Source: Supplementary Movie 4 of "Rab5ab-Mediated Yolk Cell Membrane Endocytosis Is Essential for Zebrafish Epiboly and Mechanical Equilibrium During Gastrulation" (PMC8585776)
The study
The authors ask what membrane uptake (endocytosis) in the yolk cell does during epiboly, the spreading of the blastoderm over the yolk. They inject morpholinos into the yolk syncytium at the 512-1024-cell stage, so that knockdown is confined to the yolk cell ("YMO"). The target here is rab5ab, a small GTPase of the endocytic pathway.

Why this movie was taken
To follow the whole-embryo appearance at the medium dose. Two sibling embryos are shown side by side: left, control morpholino ("Control YMo"); right, rab5ab morpholino, 4 ng ("Rab5ab YMo 4ng"). Bright field on a macroscope, 4X, embryos still in their chorions; no fluorescent marker. One frame every 5 min, starting at sphere stage; the printed clock runs 00:00 to 18:00 (read as h:min), whereas the caption says filming ended at 16 h post fertilization. Scale bar 250 µm. Any yellow arrow was added by the authors.

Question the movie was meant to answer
Does yolk-cell rab5ab knockdown change the embryo's development or shape compared with the control, and if so when and how?

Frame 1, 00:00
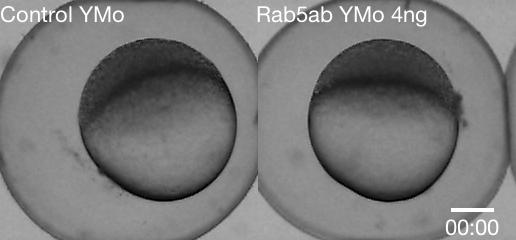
Each embryo is a cap of blastoderm cells sitting on one giant yolk cell, inside its chorion. The blastoderm has a thin epithelial cover, the enveloping layer, over loosely packed deep cells. Beneath its margin lies the yolk syncytial layer, a nucleated, cytoplasm-rich part of the yolk cell. In zebrafish generally, epiboly begins as the yolk domes up into the blastoderm and the deep cells thin out. The syncytial layer then helps draw the attached enveloping layer toward the vegetal pole, using microtubules and a contractile actomyosin band. Yolk-cell membrane just ahead of the margin is internalised as the exposed surface shrinks. Rab5 drives fusion and maturation of early endosomes, so yolk-restricted rab5ab knockdown tests whether this uptake matters for spreading and shape; any blastoderm defect would probably be secondary to the yolk.

Both embryos are now at about sphere stage: the granular, light-scattering blastoderm still occupies the animal region, and the smoother yolk is mostly uncovered. The blastoderm–yolk boundary arches toward the animal pole, which could be early doming or just an oblique view, especially in the tilted control. Both are rounded and intact, so knockdown has produced no clear difference in shape yet. Ragged material already clings to the knockdown's margin on one flank, perhaps debris or cells shed after injection, so later roughness there need not be a knockdown effect.

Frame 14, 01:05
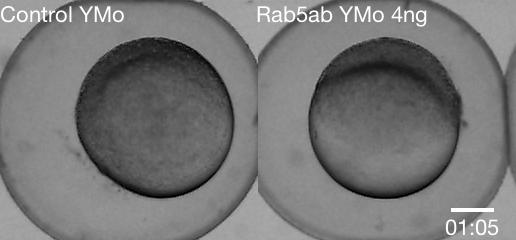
Both embryos are doming: the yolk cell pushes up into the blastoderm as the deep cells, probably intercalating radially, thin the cap. In the knockdown the boundary rises and arches toward the animal pole and the cap above it is clearly thinner, most of this by about 00:45, so real doming is likelier than a purely oblique view. Yolk rab5ab knockdown at this dose therefore has not blocked the start of epiboly.

Granular blastoderm also comes to cover more of the facing yolk in both embryos. In the knockdown its near edge shifts almost 200 µm vegetally, mostly between 00:25 and 00:50, leaving roughly the vegetal third bare, while the margin in profile at the embryo's sides hardly moves. Such a mismatch suggests that the embryo tips its animal side slightly toward the viewer as its cells spread. The control probably does this more strongly, because blastoderm sweeps over its whole facing surface within the hour, faster than epiboly should carry it. The larger bare area in the knockdown is therefore not evidence of delay. Both yolks remain round, without constriction.

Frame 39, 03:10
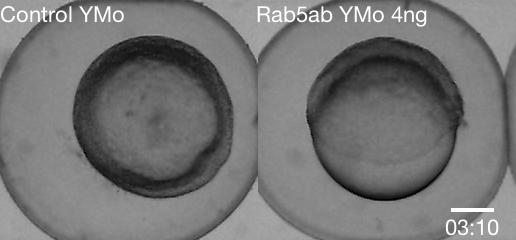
The control has entered gastrulation: its marginal deep cells have gathered into a germ ring, and one sector has thickened into what is almost certainly the shield, the dorsal organizer. The ring emerges gradually from about 01:45, and the inward bulge is clear by 02:30, the expected time after sphere. In zebrafish generally, internalising mesendoderm builds the ring and convergence builds the shield. A complete ring means we are looking nearly along the animal–vegetal axis, a view that hides how far the margin has descended.

The knockdown seen from the side continues epiboly. Its cap thins and its lateral margin descends to roughly the equator, while a faint arc lower on the facing yolk, probably the near margin, sharpens and lies about 70 µm further vegetal than at 01:05. A small step now separates the wider blastoderm from the narrower yolk below, perhaps from marginal tension or germ-ring thickening. That could be an early shape defect, but also a normal margin in profile. No shield is identifiable, though it may lie out of view.

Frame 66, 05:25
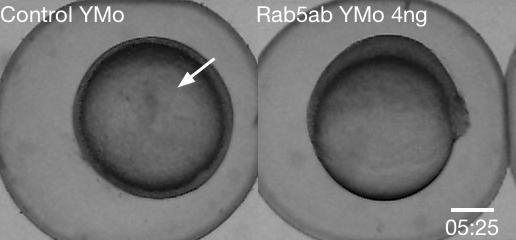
The knockdown's internalised cells are on the move while its margin lags behind. From about 03:40 a darker, grainy sheet spreads from the margin over the facing yolk toward the animal pole, its front crossing some 350–400 µm by 05:25, or about 3.5 µm/min. This is probably mesendoderm, which in zebrafish generally migrates animalward after internalising (PMC9473572), so gastrulation movements seem to start despite the yolk knockdown.

The margin gains much less. Its near edge shifts about 60 µm back toward the animal pole until 04:20, perhaps through slight rolling, then only regains its 03:10 level; its lateral edge goes from about half to two-thirds of the way down. A broad vegetal yolk stays bare. About 5.5 h after sphere, normal siblings would be near the end of epiboly, so this now favours real delay.

On the flank carrying ragged material since the start, tissue heaps into a projecting, rough-edged mass while the flank above it flattens. Cells may be converging there while the yolk fails to draw the margin onward; whether this is the dorsal side is a guess, and local extrusion or injury is also possible.

In the control, the germ ring and shield bulge smooth into a thin, even rim as the blastoderm spreads and thins. The authors' arrow may mark the advancing margin, but no clear edge is resolved there yet.

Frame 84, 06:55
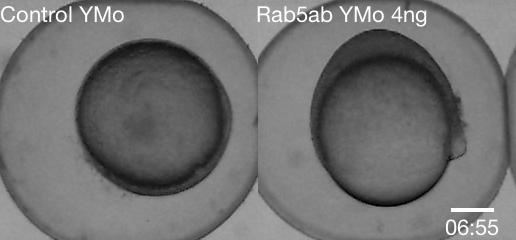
The knockdown embryo is being drawn out along its animal–vegetal axis. It becomes slightly taller, its yolk slimmer, and its blastoderm piles into a thicker, more pointed animal cap, perhaps helped by mesendoderm arriving there. The margin is late but still advancing: the shoulder on the smooth flank slips vegetally, and the lower tip of the marginal mass descends about 140 µm, though much vegetal yolk still looks bare. Unbalanced tension between a spreading blastoderm and a yolk surface that is removed too slowly could deform the embryo instead of closing it. In other work yolk rab5ab knockdown reduced both macropinocytosis and actomyosin contractility, and embryos were often elongated like this (PMC12912265), so a simple excess of marginal squeezing is only one possibility. Nothing here reports tension.

The projecting mass stays ragged above and grows a more translucent lobe below, which looks less like ordered involution and more like extruding cells or a yolk bleb.

In the control, a diffuse dark patch condenses near the centre from about 05:55 and persists, while a faint arc beside it narrows until about 06:40. At this age the blastopore closes and cells gather into a tailbud. The patch is probably that gathering tissue, since in another control of this study a matching patch later rolls to the tail end; the arc may be the last of the closing margin. The yolk stays round.

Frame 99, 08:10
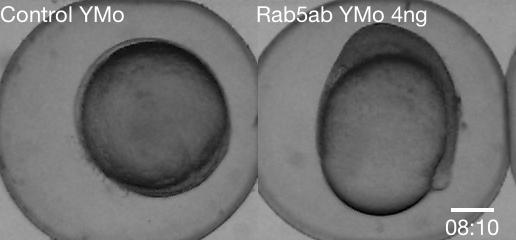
The knockdown embryo is still deforming as its margin advances vegetally, fastest beside the projecting mass. The embryo lengthens by roughly a tenth along the animal-vegetal axis while its waist narrows, the yolk becomes oval, and the blastoderm peaks into a narrower cap, with the smooth flank beneath turning slightly concave from about 07:45. Unbalanced tension against slow yolk-surface removal would explain this, though tension is not measured here. The vegetal yolk still appears uncovered, at an age when normal siblings should have closed it.

The projecting mass now reads differently: simple extrusion or a yolk bleb looks less likely. It smooths into a thick band continuous with the cap, and its blunt, pale tip advances nearly 200 µm vegetally, about 2.5 µm/min, with the yolk notched beside it by 08:00. Deep cells are probably converging and extending into a dorsal axis despite incomplete epiboly, but its identity is unproven and ragged debris remains above.

The control yolk stays round. Its central dark patch, probably the tailbud seen through the yolk, becomes fainter while thin tissue emerges along opposite edges, consistent with axis formation or slight rolling.

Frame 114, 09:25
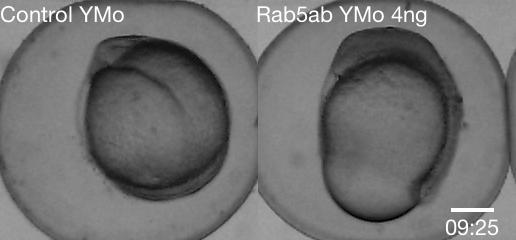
The knockdown's yolk is now being indented from its dorsal-like side rather than drawn out. The embryo's length barely changes, but the dorsal-like band thickens, and its tip moves vegetally and bends inward by roughly 100 µm, deepening the yolk notch. The opposite flank shows only a trace of a waist, and a faint boundary separates darker, covered yolk from a paler vegetal lobe, so the margin has probably passed the equator unevenly, further along on the band's side. Pressure from the extending axis may explain the one-sided notch better than an even tightening of the marginal band, though both could act. The cap broadens and loses its peak, with a sharper step at one shoulder, perhaps as head tissue thickens; rolling is possible.

In the control, a translucent swelling rises at one axial end between about 08:50 and 09:10, while a groove spreads across the yolk and the dark central patch slides toward the opposite edge. If that patch is the tailbud, the swelling is probably the head, brought into profile as the embryo rolls and the axis presses into the yolk. Yolk indentation alone is therefore not a knockdown defect; vegetal yolk that still looks bare is the stronger difference.

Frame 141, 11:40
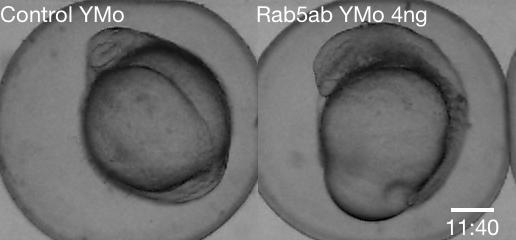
Both embryos are now building a head-to-tail axis, so the knockdown is patterning and elongating tissue although its yolk still looks incompletely enclosed. Its former cap resolves into a head. The blunt front extends roughly 100 µm outward and down over the yolk, the tissue thickens, and faint internal contours appear, probably brain or optic folds. The head continues over the animal pole into the flank band, which settles that band as the dorsal axis, as guessed at 08:10.

At its posterior end, the knockdown's tail tissue presses against the notched yolk, where a rounded profile sharpens from about 10:25. This may be a curled tailbud, a yolk fold beside a persistent blastopore, or even Kupffer's vesicle, although it is large for one. The pale vegetal lobe and slight waist barely change, suggesting that closure has largely stalled while axial morphogenesis continues. Ragged cells accumulate on the dorsal flank, perhaps extruded or dying.

The control develops an oval optic primordium in its head, confirming its 09:25 swelling as head. At the far side of its compact yolk, bulging tissue shows oblique, block-like lines by about 11:15, probably posterior trunk dividing into somites. A blurred dark smudge moving along the yolk edge beyond it is probably the tailbud, out of focus.

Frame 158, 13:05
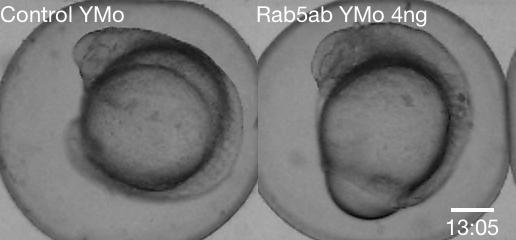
A boundary is becoming visible around the knockdown's uncovered yolk. From about 12:10 the rounded profile by the tail flattens into a crease crossing the yolk from the tail tip to a small nick on the flank opposite the trunk, with a paler vegetal lobe beyond it. This fits a blastopore margin running obliquely round the yolk, well down on the trunk side and lagging on the other. The nick stays shallow, no more than about 15 µm, so the margin holds its place without visibly strangling the yolk; whether its actomyosin band is tightening is not reported here. A yolk fold at the margin now seems likelier than a curled tailbud or Kupffer's vesicle, because the rounded outline did not persist.

Axial morphogenesis continues: a curved optic outline emerges in the head, the trunk thickens, and the thin tail tip moves roughly 75 µm along the lobe.

The control's compact yolk shows no such crease. Between 12:50 and 13:05 the embryo abruptly rolls, probably passively or by an early muscle twitch, exposing trunk wrapping around the yolk and a likely tailbud approaching the head side; that jump is not growth.

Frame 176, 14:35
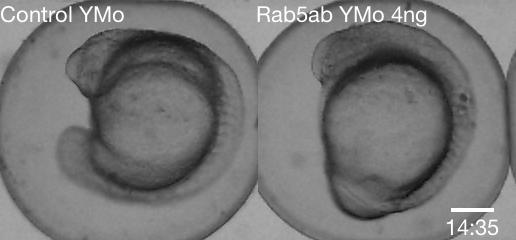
The control is now freeing its tail, while the knockdown is still working tissue over its vegetal yolk. In the control, the tailbud projects about 50 µm farther and a cleft opens between it and the yolk, which draws back and indents nearby. The head also deepens against the yolk, and repeated blocks along the trunk are almost certainly somites. Elongation and yolk reshaping probably combine here, with some slow rolling.

The knockdown's trunk also shows faint segmentation, so paraxial mesoderm is patterning despite the yolk defect. The nick on its flank stays shallow, the crease becomes a tented fold with fine streaks below it, and tail tissue advances along the lobe, smoothing the outline. Vegetal yolk is therefore probably being enclosed very late or compressed by the growing tail, and the margin may not be held permanently at the crease. Closure itself is not resolved, and no free tail has formed.

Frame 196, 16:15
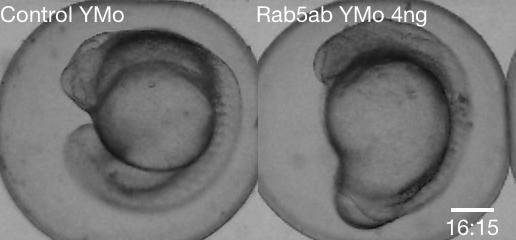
The control yolk cell is now remodelling into two regions, probably the start of the yolk extension. From about 14:50 to 15:25, a sharp curved boundary separates the round yolk ball from a paler crescent along the posterior trunk; the boundary then stabilises. The crescent lies within the former yolk outline and is about as bright as the yolk, so it is unlikely to be an empty gap. In zebrafish generally, the posterior yolk narrows at this age as the trunk straightens. The yolk withdrawal I noted at 14:35 was probably its beginning. The trunk and tail bow about 60 µm away from the yolk ball, but the tail tip stays curled against it. Slow rolling may exaggerate the separation.

The knockdown yolk narrows too: from about 15:10 its ventral flank becomes concave, deepening to more than 60 µm, and the posterior lobe lengthens roughly 60 µm. The hollow forms nearer the head than the old nick at the crease, and the tented fold flattens, which favours tail outgrowth and belated yolk-extension shaping over blastopore constriction, though closure remains unresolved. The head also lifts, with a clear optic outline. The knockdown is thus still elongating, but its tail remains a blunt lobe on the yolk.

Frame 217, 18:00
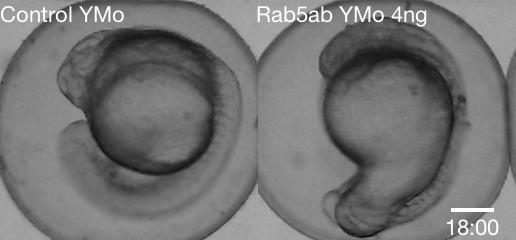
The knockdown's yolk is now dividing into a round ball and a narrower posterior arm. Its shallow ventral hollow becomes a sharp angle, moving about 125 µm inward and narrowing the neck by roughly a fifth, while the tail end extends about 50 µm. The change is steady and accompanies trunk straightening, so late yolk-extension shaping is likelier than blastopore constriction; slow rolling may contribute. From about 16:45 a small translucent lobe emerges beside the tail, perhaps tailbud or fin-fold tissue, a blister or leftover yolk. Closure remains unproven.

The control's head and tail each advance only about 25 µm. Its pale crescent beside the yolk ball narrows, especially around 17:10–17:25, but keeps its outline and its yolk-like brightness. Slow rolling, with the ball moving across it, probably explains the narrowing, so an obliquely seen yolk extension remains the best reading.

By the end, yolk rab5ab knockdown has left an elongated, straighter embryo with a blunt tail, against the tightly curled control. Axis formation and segmentation persist, so slow, distorted epiboly is the main visible defect.

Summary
The blastoderm spreads over a single yolk cell, whose syncytial layer helps draw the margin vegetally. In zebrafish generally, yolk membrane ahead of the margin is internalised as it advances. Both embryos start round at sphere and dome by 01:05. The control forms a germ ring and probable shield by about 02:30–03:10, and probable tailbud tissue gathers from 05:55. Its yolk stays compact as a head (from about 09:00), optic primordium and somites form, and it ends curled around the yolk.

In the rab5ab knockdown, the lateral margin reaches roughly the equator by 03:10 and two-thirds of the way down by 05:25, leaving vegetal yolk bare, while probable mesendoderm migrates animalward. By 08:10 the embryo is about a fifth longer along its animal–vegetal axis than at 05:25. The margin advances unevenly, faster along the future trunk. By 13:05 a crease sets off a vegetal lobe, with only a shallow nick on the flank. Head, optic outline and faint segmentation still form. From about 15:10 the yolk narrows at a new site into a posterior arm. Closure is never resolved.

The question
Yes, in this embryo: the movie answers partly. Doming looks unaffected, and 00:00 shows no clear shape difference. The defect emerges around 05:25 as a lagging margin, becomes elongation by 06:55–08:10, and is still plain at 13:05, when vegetal yolk looks bare beside a segmenting control. At 18:00 the knockdown remains straighter and blunt-tailed, although it has an axis.

The movie cannot time epiboly precisely, because the control is viewed along its axis and later rolls. With one embryo per condition, no rescue and no membrane marker, it does not show that reduced endocytosis is the cause. Other work reports that yolk rab5ab knockdown also lowers actomyosin contractility (PMC12912265), so the two cannot be separated here. The study's 8 ng movie is harsher: that yolk pinches and bursts at about 06:15–07:05, which fits a dose effect. The 18:00 clock disagrees with the caption, and the scale bar makes the embryos about 0.95 mm across, above the usual 0.7 mm, so stages and absolute distances are approximate.

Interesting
First, mesendoderm migration and then head, trunk and tail development proceed while vegetal yolk looks uncovered (03:40–13:05). Knockdown of rab5ab in the whole embryo is reported to abolish nodal signalling (PMC4294769), so confining it to the yolk may spare internalisation. I am fairly confident about the timing, less about independence. Margin and mesoderm reporters, such as tbxta or gsc, filmed together in many embryos would test it.

Second, the vegetal lobe at 13:05 later becomes part of a narrow posterior arm (16:15–18:00), but the new hollow forms nearer the head than the old crease. This could be belated closure followed by yolk-extension shaping, or tail growth compressing exposed yolk. I am moderately sure of the reshaping, unsure of closure. Labelled enveloping layer and actin, with laser cuts of the margin, would distinguish these.

Third, ragged material sits beside the knockdown's margin already at 00:00, and the later dorsal flank carries ragged cells there. It could be injection damage or shed debris, or reflect weak cell attachment at the margin; my confidence is low. Its frequency across injected controls, rescue with resistant rab5ab RNA, and death and junction markers would test this.

